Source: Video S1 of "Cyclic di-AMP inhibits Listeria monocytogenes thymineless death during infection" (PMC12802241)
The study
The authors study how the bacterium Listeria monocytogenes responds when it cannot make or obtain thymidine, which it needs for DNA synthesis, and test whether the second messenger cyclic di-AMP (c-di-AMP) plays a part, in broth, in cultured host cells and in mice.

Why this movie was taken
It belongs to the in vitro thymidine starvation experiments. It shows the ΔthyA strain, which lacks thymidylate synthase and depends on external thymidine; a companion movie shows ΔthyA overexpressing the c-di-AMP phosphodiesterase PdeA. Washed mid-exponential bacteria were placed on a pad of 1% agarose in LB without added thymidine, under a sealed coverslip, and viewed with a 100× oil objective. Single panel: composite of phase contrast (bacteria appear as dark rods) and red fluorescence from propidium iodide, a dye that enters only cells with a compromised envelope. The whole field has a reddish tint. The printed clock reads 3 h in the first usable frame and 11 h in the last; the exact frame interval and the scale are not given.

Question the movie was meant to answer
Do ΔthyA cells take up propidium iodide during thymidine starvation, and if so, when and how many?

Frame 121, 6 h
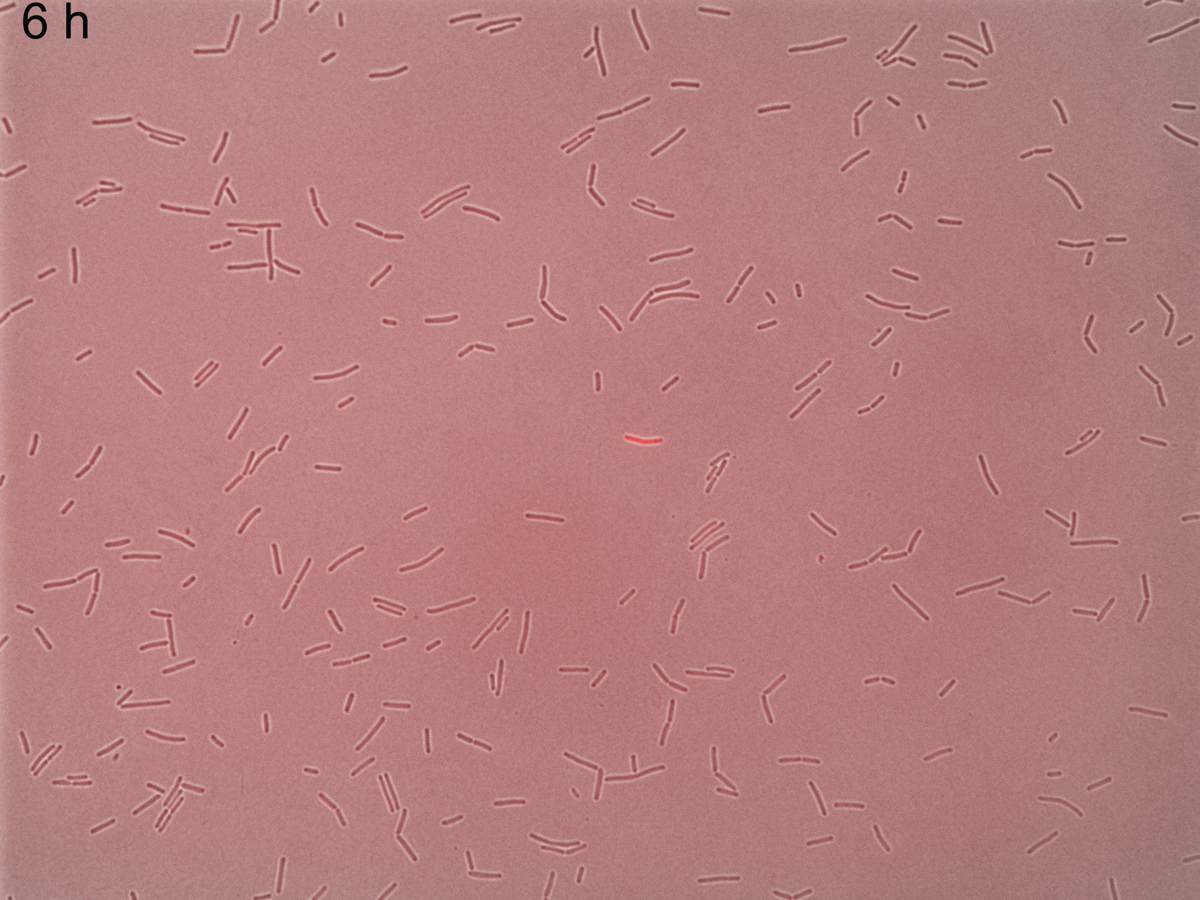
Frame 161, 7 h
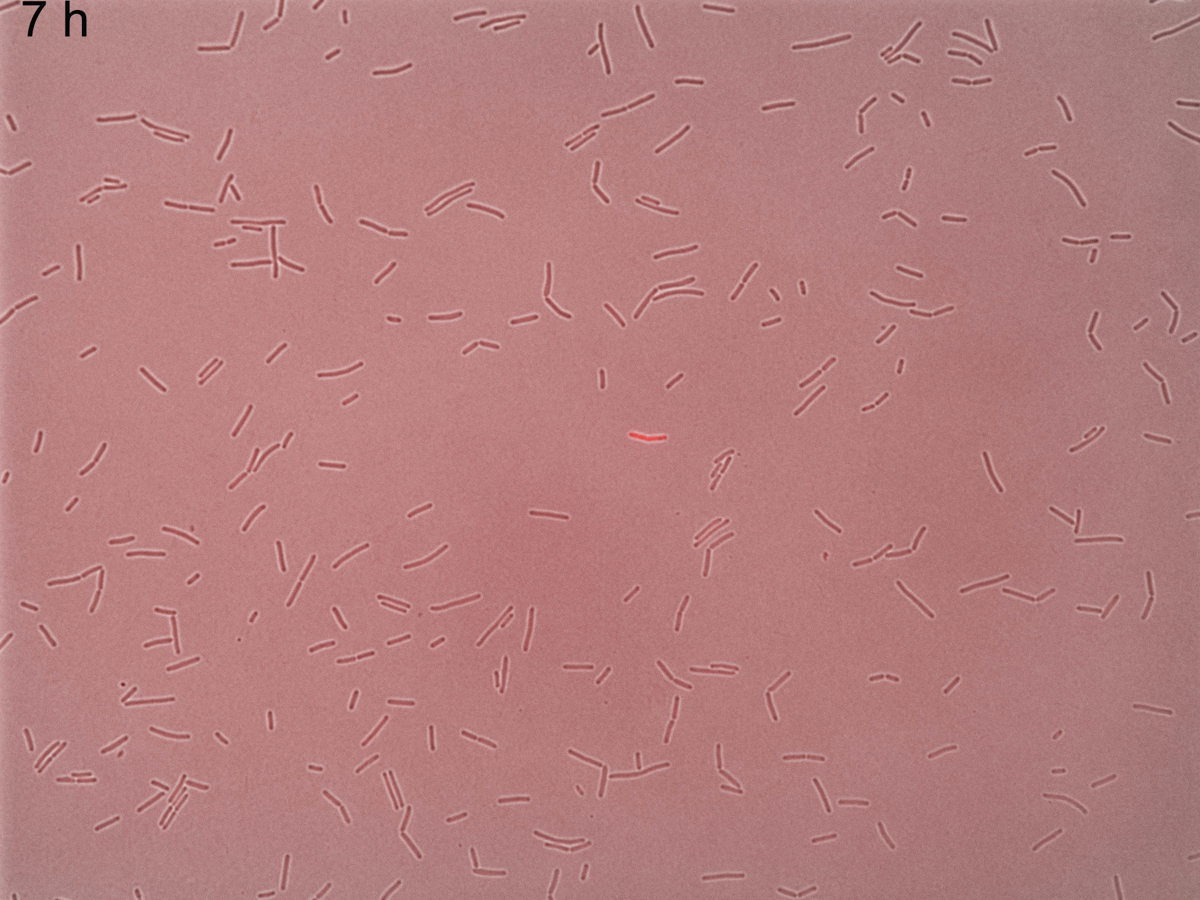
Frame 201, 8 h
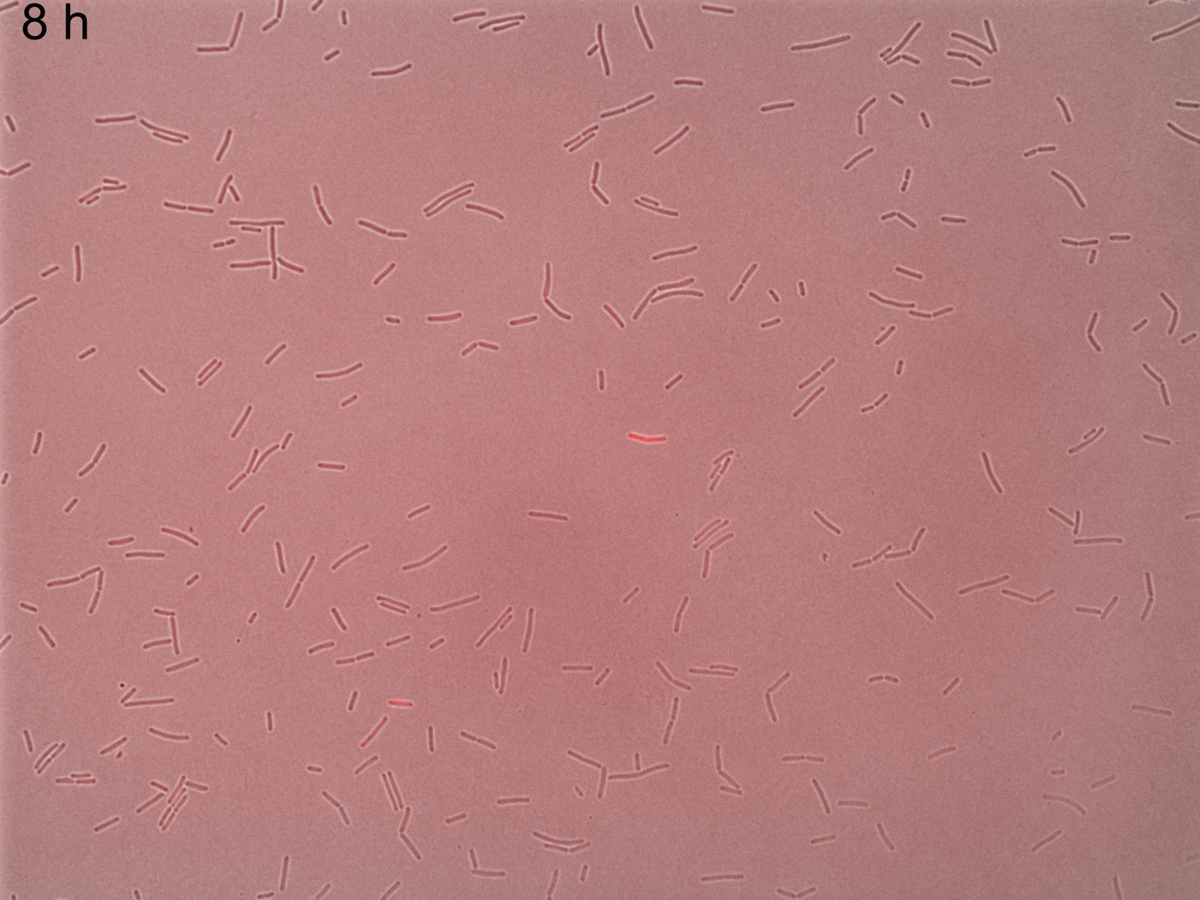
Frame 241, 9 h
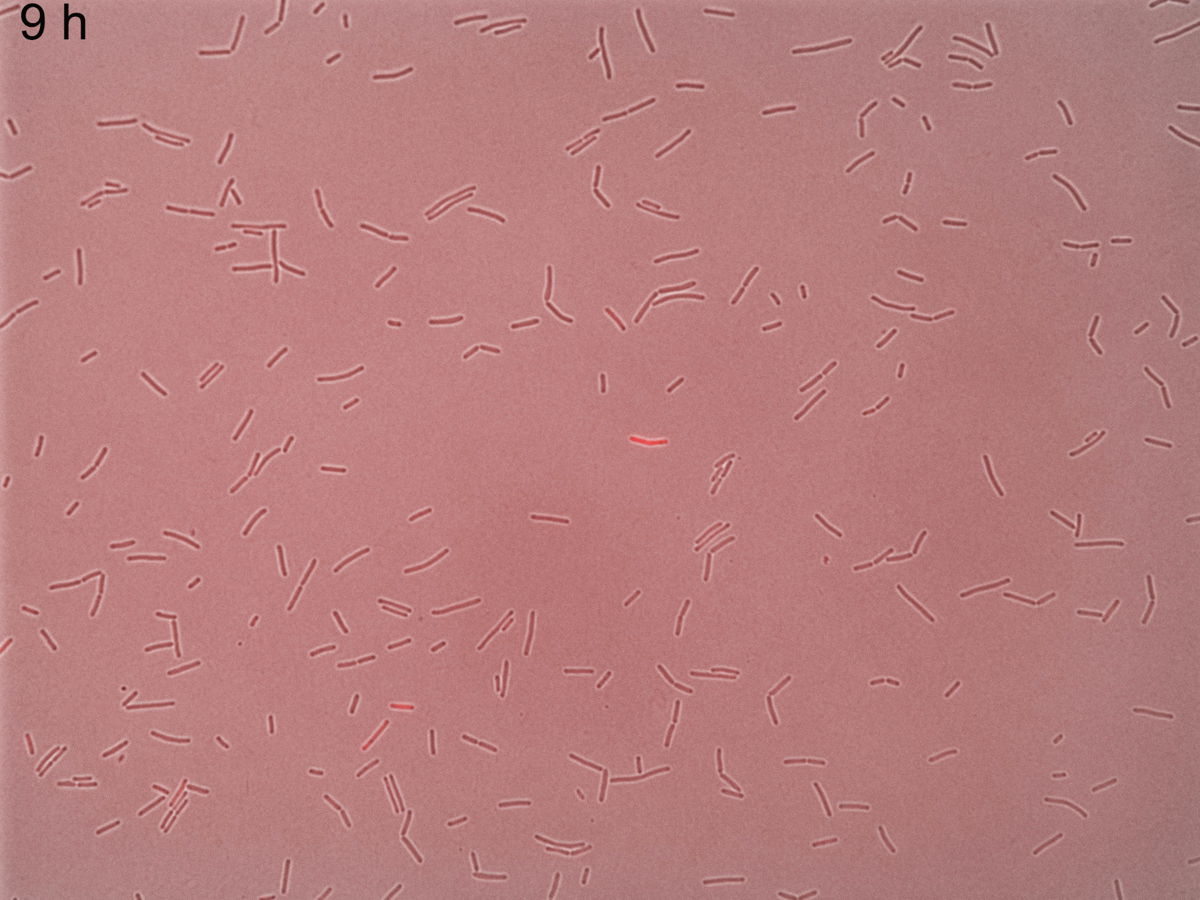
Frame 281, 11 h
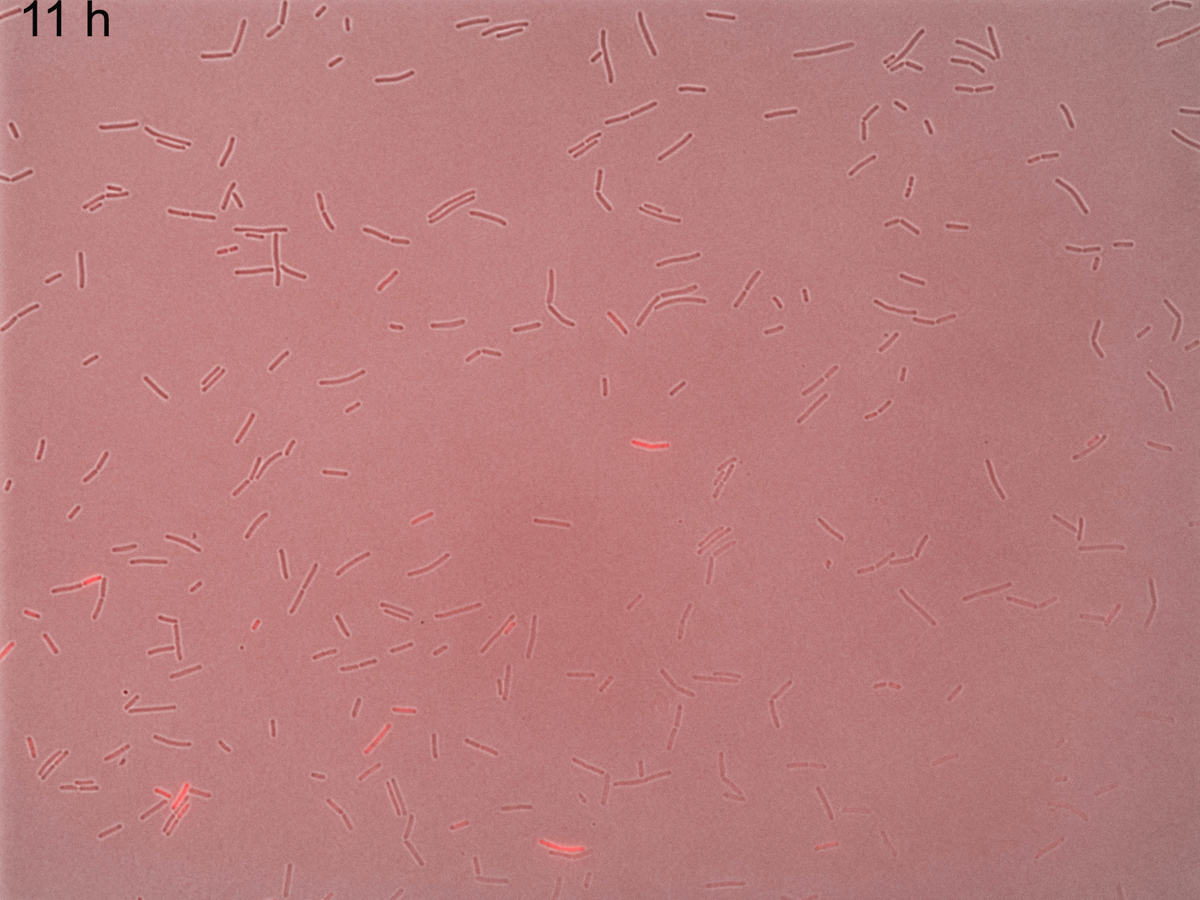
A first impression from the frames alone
Starved cells contract hours before they admit propidium iodide. Seen: several rods shortened by about 5-10% between 6 and 7 h while excluding dye or nearly so, held that length, and stained clearly only at 9 or 11 h. By the notes' tally, most rods stained at 11 h had already shortened by more than 6% by 9 h, against about 6% of unstained rods. Known: a Gram-positive wall is stretched by turgor, and small solutes can leak through lesions that hardly admit propidium iodide. Inference: starved cells may lose turgor through an ion-leaky or depolarized stage before the barrier fails outright. Loss of volume rather than swelling is not what simple osmotic over-pressurization predicts, which matters because low c-di-AMP is expected to raise osmolyte uptake. A brief swelling between hourly views could have been missed.

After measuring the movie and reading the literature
Starving Listeria shrink before clear dye staining
In one movie of thymidine-starved Listeria with lowered c-di-AMP, 128 of 181 rods that took up the death dye had already shortened by at least 5% an hourly view or more earlier, though a faint trace of dye often arrived with the shrinkage.

Do thymidine-starved Listeria shrink before their envelope admits propidium iodide? Shrinkage before clear staining is real. Shrinkage while dye is truly excluded is not established.

The main movie holds eight images about an hour apart. I measured rod length in the phase signal alone. A few dThyA rods lose 6-10% of their length between 6 and 7 h and brighten later. By 9 h, 7 of 10 rods stained at 11 h had shortened by more than 6%, against 9 of 131 unstained rods. Contraction came earlier than staining in 7 of 12 tracks and in the same view in 5.

The companion strain, with c-di-AMP lowered by PdeA, gives numbers: earlier in 128 of 181 stained rods, same view in 50, later in 3. Varying the contraction threshold keeps 112-137 earlier. At 7 h, dye-negative contracted rods far from bright neighbours stained by the next view in 13 of 26, versus 3 of 45 uncontracted rods. Stained rods hold their length in the same images, and the changes are bimodal, so focus or scale is not the main cause.

Contracting rods also narrow and darken; later staining changes neither length nor width. This is what water loss with retained dry mass would look like. Turgor, ions and voltage were not measured.

Several results go against two separate stages. A faint dye signal rises during contraction itself (+0.89 versus +0.17 s.d., p=3e-7), although 17 of 32 rods stay within the range of uncontracted ones. In dThyA, dye-negative contracted rods stained next in 0/3, 0/5 and 0/7 at 7, 8 and 9 h, and only 10 of 31 rods contracted by 9 h were seen to stain. One small leak with slow dye accumulation fits nearly as well. Hourly views cannot settle this or exclude a brief swelling.

The paper reports only more dye uptake at 11 h; Fig. 2C skips 7-9 h. Its Fig. 5B shows low c-di-AMP cells losing viability in broth by 4 h, so contraction on the pad need not be the moment of death.

The nearest known result is condensation of antibiotic-damaged E. coli and B. subtilis through tiny membrane defects, with dye arriving together or later; LL-37 shrinks E. coli similarly. What remains new is the setting and the strain contrast: 122 of 214 low c-di-AMP rods contracted by 7 h, against 6 of 213 in dThyA, from one movie each.

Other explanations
1. One lesion, slow dye (about 43%). For: trace dye appears during contraction, dye climbs over 1-4 h, same-view events. Against: 17/32 contracting rods show no dye rise beyond that of others; 42 pdeA rods contracted with dye at noise, then reached a median of 25 s.d. by 11 h.
2. Outside osmotic change such as pad drying, shrinking only turgid cells (about 8%). For: a burst at 6-7 h in the pdeA movie (98 of 214 rods), weak height dependence. Against: bimodal response, contraction in other intervals, prediction of later staining within height bands.
3. Focus, scale or segmentation as the whole effect (about 2%). Against: stable stained rods in the same images, agreeing second-moment length, visible strips. For: it does explain the 9-11 h general drift in the main movie.
4. Wall remodelling or division splitting (about 2%): explains isolated rods such as 165, not joint narrowing and darkening.
5. Light or dye toxicity (0.1 mg/mL propidium iodide present throughout): a possible cause of any of these; untested.

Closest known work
Nearest: PMC8055701 (opened), Wong et al. 2021. Antibiotic-treated E. coli, and also B. subtilis, undergo cytoplasmic condensation with length and turgor loss, modelled as nanometre membrane defects; condensation irreversible with ciprofloxacin; dye rises during condensation (ciprofloxacin) or significantly only later at lysis (kanamycin). Same: small-leak contraction, with dye together or later. Differs: drugs, about 1 min contraction, no Listeria, no thymidine starvation, no c-di-AMP.

PMC5509375 (opened): LL-37 shrinks E. coli at outer-membrane permeabilization, then again with Sytox entry within about 5 min, attributed to osmolyte loss.

PMC9728487 (opened): E. coli starvation survival depends on envelope and ion homeostasis; no contraction-to-dye sequence in the passages read. It cites PMC8214708 (starvation shrinks the cytoplasm) and PMC12442806; both tried and unavailable.

PMC5007472 (opened): real-time propidium iodide method; no shrinkage precursor in the passages read.

Left as new: the order in thymidine-starved Listeria, and the much earlier, near-general contraction in the one low c-di-AMP movie. Searches in checks returned no title or opening reporting it; only titles and abstracts are searchable.

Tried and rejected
Per-frame red baseline regression failed in late pdeA frames (s.d. inflated to 34); replaced by a pooled early baseline. Early 'contractions' at 3-4 h in the main movie are rods growing less than the median. Contractions first called at 11 h in the main movie (62) coincide with defocus. Tested as main cause and rejected: scale or focus shift, glare from bright neighbours and image height, a one-time shift of all cells (bimodal steps). A search for elongation one view before contraction found none. Dropped on review: the count of 184, and the wording that contraction is the committing event.

